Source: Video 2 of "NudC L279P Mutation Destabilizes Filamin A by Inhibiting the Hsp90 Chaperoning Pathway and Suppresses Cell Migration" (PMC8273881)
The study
The authors work with cultured human cells and ask whether NudC, a cochaperone of the chaperone Hsp90, and a point mutant of it, NudC-L279P, have any effect on the actin cross-linking protein filamin A and on cell movement.

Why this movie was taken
It is one of three matching movies of RPE-1 cell lines stably expressing GFP alone, GFP-NudC or GFP-NudC-L279P. By its caption and file number this one is the GFP-NudC line (normal, unmutated NudC). Green is the GFP-NudC fusion protein; no other marker is described. Single panel, live confocal time-lapse (LSM880). The methods give one image every 5 s for 700 cycles; this file has 76 frames, roughly 43 s apart by the printed clock, which runs from 0:00:00.813 to 0:53:51.372 (h:min:s). A scale bar is at bottom right, but its label is too small to read with certainty. The caption mentions migration tracks, but no track lines are seen in the first and last frames.

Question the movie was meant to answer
How, and how far, do individual cells of this line move during about 54 min?

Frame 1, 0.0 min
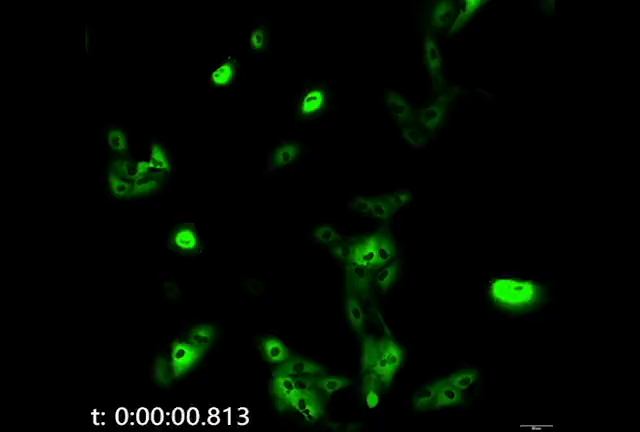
These RPE-1 cells, an immortalized human retinal pigment epithelial line, are sparsely plated and have open substrate to crawl into. Such cells normally advance by pushing out a thin lamella with polymerizing actin, gripping the substrate through integrins, and pulling the rear up with actomyosin. Filamin A cross-links the actin filaments and ties them to integrins, so its supply can affect both protrusion and adhesion. NudC helps Hsp90 fold or stabilize client proteins, and it is also known as a partner of the dynein pathway. The movie tests how cells carrying extra normal NudC move; filamin and actin are not labelled, so any link to them must come from the other experiments.

GFP-NudC fills the cytoplasm and is largely excluded from the nuclei, which stand out as dark ovals, fitting a mainly cytoplasmic cochaperone. Its level differs greatly between cells, so the line is not uniform in dose. Some cells are solitary and compact; others sit in contact in small islands or chains, where neighbours probably restrict their movement. Several are elongated, suggesting polarity, but one frame cannot show direction or speed. One small, bright, compact cell at an island's edge may be rounding or poorly spread. Thin lamellae may hold too little GFP-NudC to be seen.

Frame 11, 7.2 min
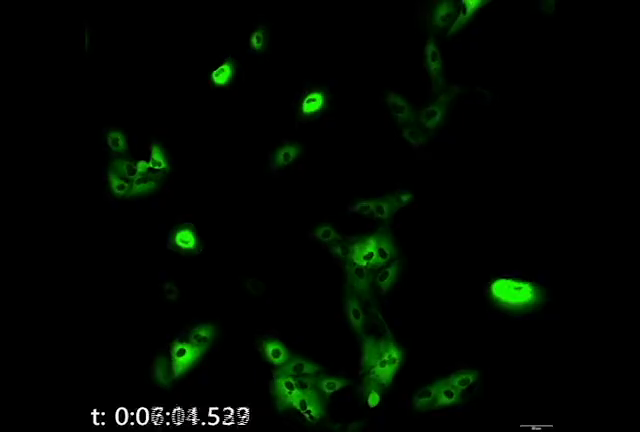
Over about six minutes by the printed clock, the cells hold their ground. Most nuclei and cell bodies shift by only a small fraction of a cell length, neighbours stay joined, and no cell divides or detaches. This fits slow mesenchymal crawling: RPE-1 cells typically cover only a few micrometres in this time, because adhesions must form, bear load and release before the body advances.

The clearest changes are local. In the small trio above the central chain, the outer cells change outline and position slightly while contact persists, probably through small protrusions and contractions at their free sides. The uppermost cell of the lower island edges inward toward its neighbours. The small bright cell within the left-hand island looks rounder, which could mean weakened adhesion or contraction; pre-mitotic rounding is possible but unproven.

GFP-NudC remains mainly cytoplasmic, with no visible redistribution accompanying these shape changes. The brightest solitary cells barely move, but this interval is too short to relate dose to motility.

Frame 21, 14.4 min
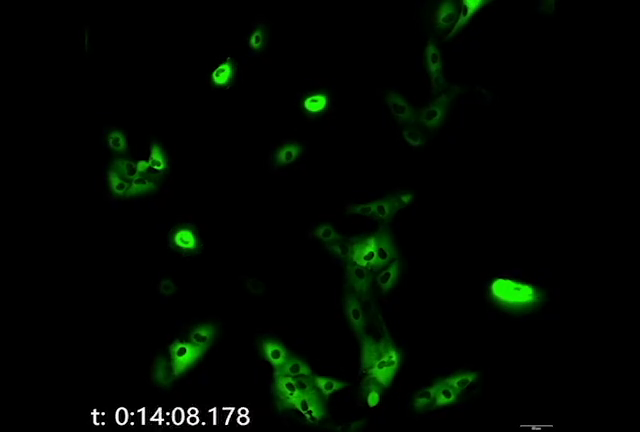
The lower island is now withdrawing a free flank, the clearest event of this interval. The cell below the uppermost one draws in the side facing open space by about a nuclear length, evenly over some seven minutes, while its nucleus hardly moves. Its right-hand neighbour becomes more sharply tapered. The slow, even pace fits adhesions along that edge letting go a few at a time under actomyosin pull, rather than one sudden detachment. In the small trio, the left cell narrows and extends a pointed process slightly into open space, probably by local actin protrusion.

One very bright solitary cell becomes a smoother, more horizontal oval and shifts about a tenth of its length away from the left-hand islands as that flank begins to draw in. The faint solitary cell near those islands also moves, by about a quarter of its length. Most of this happens in about two minutes as its trailing end withdraws, so it is a short step rather than steady crawling.

Fine spikes or specks fringe two other bright cells, possibly filopodia or retraction fibres. The small bright cell in the left island stays compact without dividing, giving no support to mitotic entry. GFP-NudC remains cytoplasmic.

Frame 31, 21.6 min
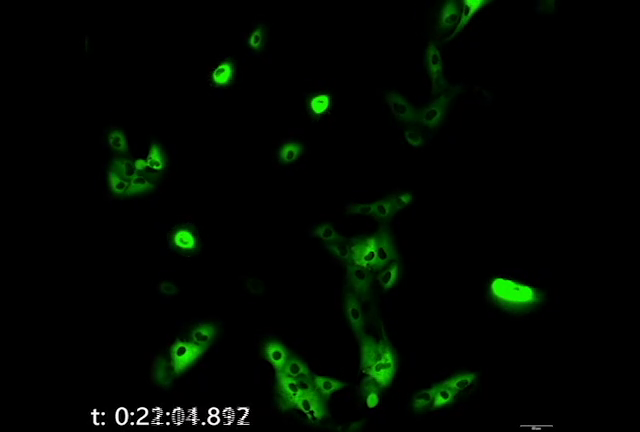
Two solitary cells near the centre of the field are now moving by pulling in their rears. The very bright one draws in the side facing the left-hand islands while its opposite edge advances less, so its oval body becomes compact and its centre shifts about a sixth of a cell length over this interval. Its dimmer neighbour below shortens its trailing taper and shifts the same way. Several other solitary cells stay put, which argues against stage drift. Actomyosin contraction with release of rear adhesions probably drives this.

Groups are drawing in free edges too. The bright cell at the base of the central chain pulls in its outer flank by about half a nuclear length, the lower-right trio slims, and the left edge of the lower island moves inward. In the upper-right group, the top cell withdraws its outer side as its nucleus slides the opposite way. The faint solitary cell near the left-hand islands slips slightly back, so its earlier advance did not persist.

GFP-NudC remains cytoplasmic; the very bright cell's narrower nuclear shadow probably reflects cytoplasm thickening around the nucleus rather than NudC entry. High GFP-NudC evidently does not prevent movement, but nearby bright cells remain still.

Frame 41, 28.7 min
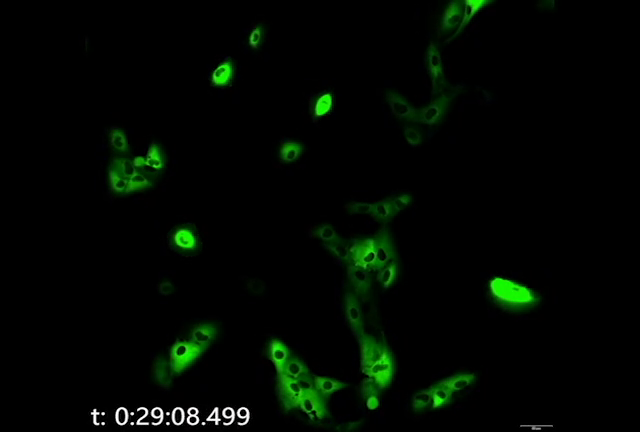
The very bright solitary cell near the centre keeps moving by pulling in its rear. Its compact body narrows into a spindle, mostly during the first four to five minutes, and then holds that shape. The flank facing the left-hand islands retracts about twice as far as the opposite edge advances, so its centre shifts by about another eighth of a cell length. Faint material persists outside the retracted flank, probably thin lamella or retraction fibres still attached there. Actomyosin contraction outpacing protrusion would explain this. Its dimmer neighbour rounds up and nearly stalls, so the movement they shared earlier has not lasted.

The uppermost cell of the lower island pulls in its outer flank and slims as its nucleus shifts inward, continuing its slow drift along the junction with its neighbours. The brightest solitary cell, beside the right-hand open space, begins to lose the dim skirt at its tapered end. In the lower-right trio, GFP-NudC becomes brighter on one side of the middle cell's nucleus, beside its junction. Because the trio's outline is shrinking, this probably marks cytoplasm piling up in a thicker region rather than NudC being recruited there.

Elsewhere changes are small, and GFP-NudC remains cytoplasmic. The very bright cell's slit-like nuclear shadow could reflect signal saturation as well as thicker cytoplasm, so it is weak evidence about nuclear NudC.

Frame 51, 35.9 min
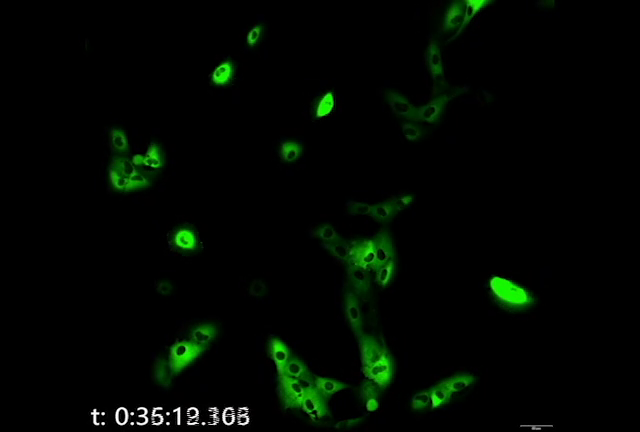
The cells are still pulling in edges more than they travel. The brightest solitary cell, beside the right-hand open space, now shrinks fastest, losing about an eighth of its visible area in this interval. Its tapered end shortens while its blunt end holds, and the dim fringe along its lower flank thins. That fits local adhesion release with actomyosin contraction, without matching advance opposite. The very bright cell near the centre keeps its spindle shape, tilting and slimming slightly; its dimmer neighbour remains nearly stalled.

Groups contract toward their own contacts. The lowest cell of the upper-right group draws in its free edge and its nucleus moves by about a third of its length toward its neighbours. The left-hand island's lower edge also moves inward, carrying the nucleus nearest to it. The uppermost cell of the lower island continues inward more slowly. By contrast, a thin process beneath the lower island reaches toward the small bright cell at the chain's end, and the right cell of the small trio extends its tip slightly into free space, both probably by actin-driven protrusion.

No cell divides or detaches, the small round island cell included, and GFP-NudC shows no clear relocation within cells.

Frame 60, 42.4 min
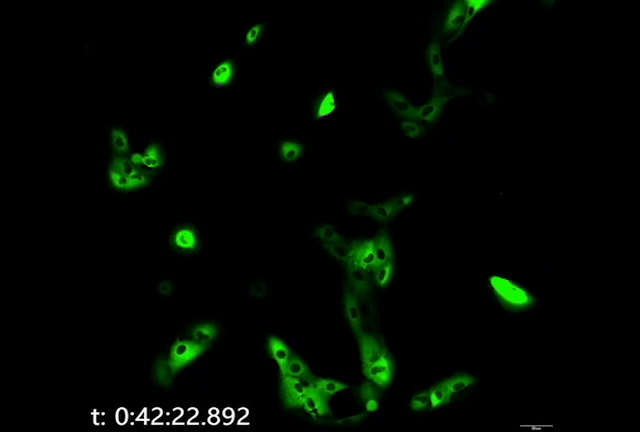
The cells keep adjusting tension at their edges, and over about seven minutes none travels far. The brightest cell by the right-hand open space again loses about a tenth of its visible area without moving. The very bright solitary cell near the centre draws in the flank facing the left-hand islands a little further and straightens the opposite side, turning from a spindle into a wedge, while its centre creeps only slightly forward. This fits continued actomyosin retraction with weak protrusion. Its dimmer neighbour stays stalled.

In the groups, movement is again inward. The lowest upper-right cell keeps edging toward its neighbours, and the outer-flank cell of the central chain does so barely, perhaps because junctions transmit pull. Protrusion persists in two places. The process beneath the lower island now makes a continuous thin band up to the small bright cell at the chain's end, though a true junction is unproven, and a process from the upper-right group lengthens a little along its axis. GFP-NudC stays out of most nuclei and shows no clear relocation within cells.

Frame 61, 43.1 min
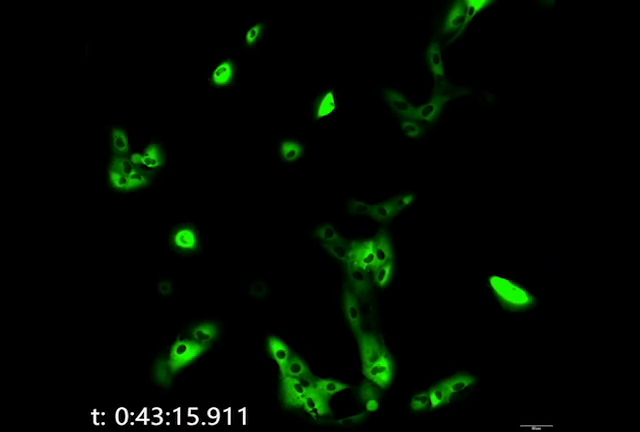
The cells hold position and shape over this interval, which the printed clock puts at only about 53 s. Nuclei, junctions and free edges stay where they were: the uppermost cell of the lower island keeps its outline, its right-hand neighbour keeps its taper, and the wedge-shaped cell near the centre neither retracts nor advances measurably.

This stillness does not mean the motility machinery has stopped. In other mesenchymal cells, actin turns over and adhesions exchange their components within tens of seconds to minutes, while the cell body usually moves a micrometre or less per minute. The earlier retractions, which built up over several minutes, fit that slower scale. No edge recoils in this minute, so no loaded adhesion visibly lets go; that does not tell us how much tension the cells carry. GFP-NudC stays cytoplasmic. Cells across the field brighten slightly at once, whatever their shape or contacts, so this is an imaging step rather than NudC accumulating.

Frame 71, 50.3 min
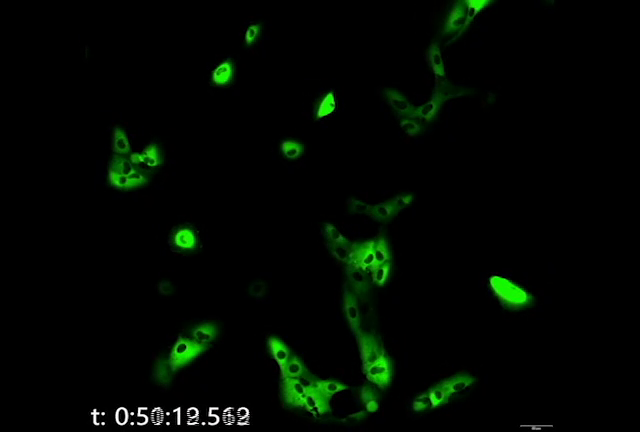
The outer-flank cell of the central chain abruptly pulls in its free edge, the clearest movement of this interval of about seven minutes. Its broad flank holds for nearly three minutes. Most of the dim flank then clears between two successive images, less than a minute apart, and a second step within about the next minute and a half leaves the cell pointed; after that the edge holds. The edge recedes by most of a nuclear length and the nucleus shifts and narrows toward its neighbours. GFP-NudC brightens on both sides of the nucleus as the cell shrinks, as expected when the same cytoplasm is packed into a thicker body. A hold followed by stepwise collapse suggests that edge adhesions gave way under actomyosin pull, with the neighbour junction as an anchor.

The uppermost cell of the left-hand islands also tapers, and the outer cell of the lower-right trio draws in slightly. Protrusion remains weak: one upper-right cell's thin process reaches slightly further. The process beneath the lower island fades in the middle while brightening beside the chain-end cell, so it may belong to that cell rather than the island. The wedge-shaped cell stalls, and GFP-NudC stays cytoplasmic.

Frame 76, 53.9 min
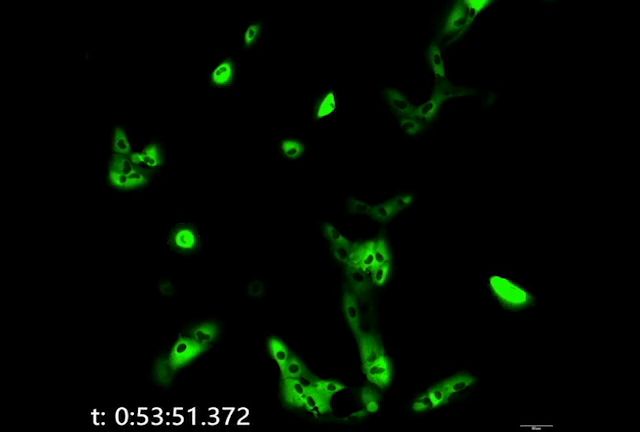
The cells end the movie crawling weakly, with only small edge movements over about three and a half minutes by the clock. The dim solitary cell between the faint left-hand cell and the central chain creeps away from the chain by about a tenth of its width, in small steady steps. In the lower island, the uppermost cell's right-hand neighbour draws its tapered tip back slightly, probably by actomyosin pull on a weakly attached edge.

The outer-flank cell of the central chain keeps its pointed shape but retracts no further, which suggests that its remaining adhesions and neighbour junctions again balance contraction. The wedge-shaped cell and the brightest solitary cell stay put, and GFP-NudC remains cytoplasmic.

Across the sampled 54 minutes, retraction and inward shifts exceed protrusion, with little net travel. Whether NudC promotes or limits this motility cannot be judged without the GFP and L279P movies.

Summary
Mesenchymal cells crawl by pushing actin-rich edges forward, gripping the substrate, and releasing and contracting their rears. Over 54 minutes these RPE-1 cells mostly did the last part. From about 7 to 14 min a cell in the lower island withdrew a free flank by about a nuclear length. From about 14 to 35 min the very bright solitary cell near the centre pulled in one flank, became compact and then spindle-shaped, and by 43 min was a wedge that stalled. The brightest cell at the right lost over a third of its visible area, and the left-hand and lower islands, the lower-right trio and the base of the central chain all drew inward. The chain's outer-flank cell retracted last and fastest, in about two minutes near 46 to 48 min. Actomyosin contraction with local adhesion release probably explains these events, with cell contacts acting as anchors. Protrusion was weaker, clearest in an upper-right cell's lengthening process and the thin band that joined the outline of the chain-end cell. No cell divided or visibly left its group. GFP-NudC stayed cytoplasmic; it brightened locally where cells shrank, while the field's total signal stayed nearly constant, which fits thicker cytoplasm rather than relocation.

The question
The movie answers this partly. Net travel is small and uneven. Two bright solitary cells hardly move. The very bright central cell shifts by nearly half its length, most of it by 35 min, and its dimmer neighbour and the uppermost solitary cell by about a third. Cells in groups can move as far: the nucleus of the top upper-right cell and that of the middle cell of the lower-right trio each travel more than a nuclear length. The largest displacements are somewhat under half the scale bar, whose label is unreadable; if it is 50 µm, as nuclear size suggests, that is about 20 µm, or 0.4 µm per minute. Motion is often inward toward neighbours. In the companion GFP and GFP-NudC-L279P movies cells also shift slowly and the range of net travel overlaps, but visible cell area falls by about 8 to 9% there against about 20% here. With one field per line this cannot show whether NudC changes motility.

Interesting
First, retraction exceeds protrusion: of the area first covered by cells, about 30% is lost and area equal to about 14% is newly gained. This could reflect weak adhesion, high contractility, light stress from frequent imaging, or lamellae too thin to see. Some cells keep their area throughout, which argues against a field-wide loss of focus. I am fairly sure of the trend, not the cause. Imaging membrane and paxillin at lower light dose, in several fields of all three lines, would test it.

Second, several nuclear shadows look lobed or paired, as in the upper cell of the lower-left group and near the base of the central chain. NudC acts in mitosis and cytokinesis, and its depletion increases multinucleation [PMC4830538], so past division errors are possible, but overlapping cells could look the same and this line carries extra NudC. My confidence is low; DNA and membrane stains in all three lines would decide.

Third, small bright bodies persist in the left island and at the chain's end, and both become rounder. The island one also shifts by about its own diameter, further than its bright neighbour, and neither divides. They could be poorly attached cells, dying cells or large blebs; I am unsure which. DNA, annexin V and membrane labels with longer imaging would separate these.

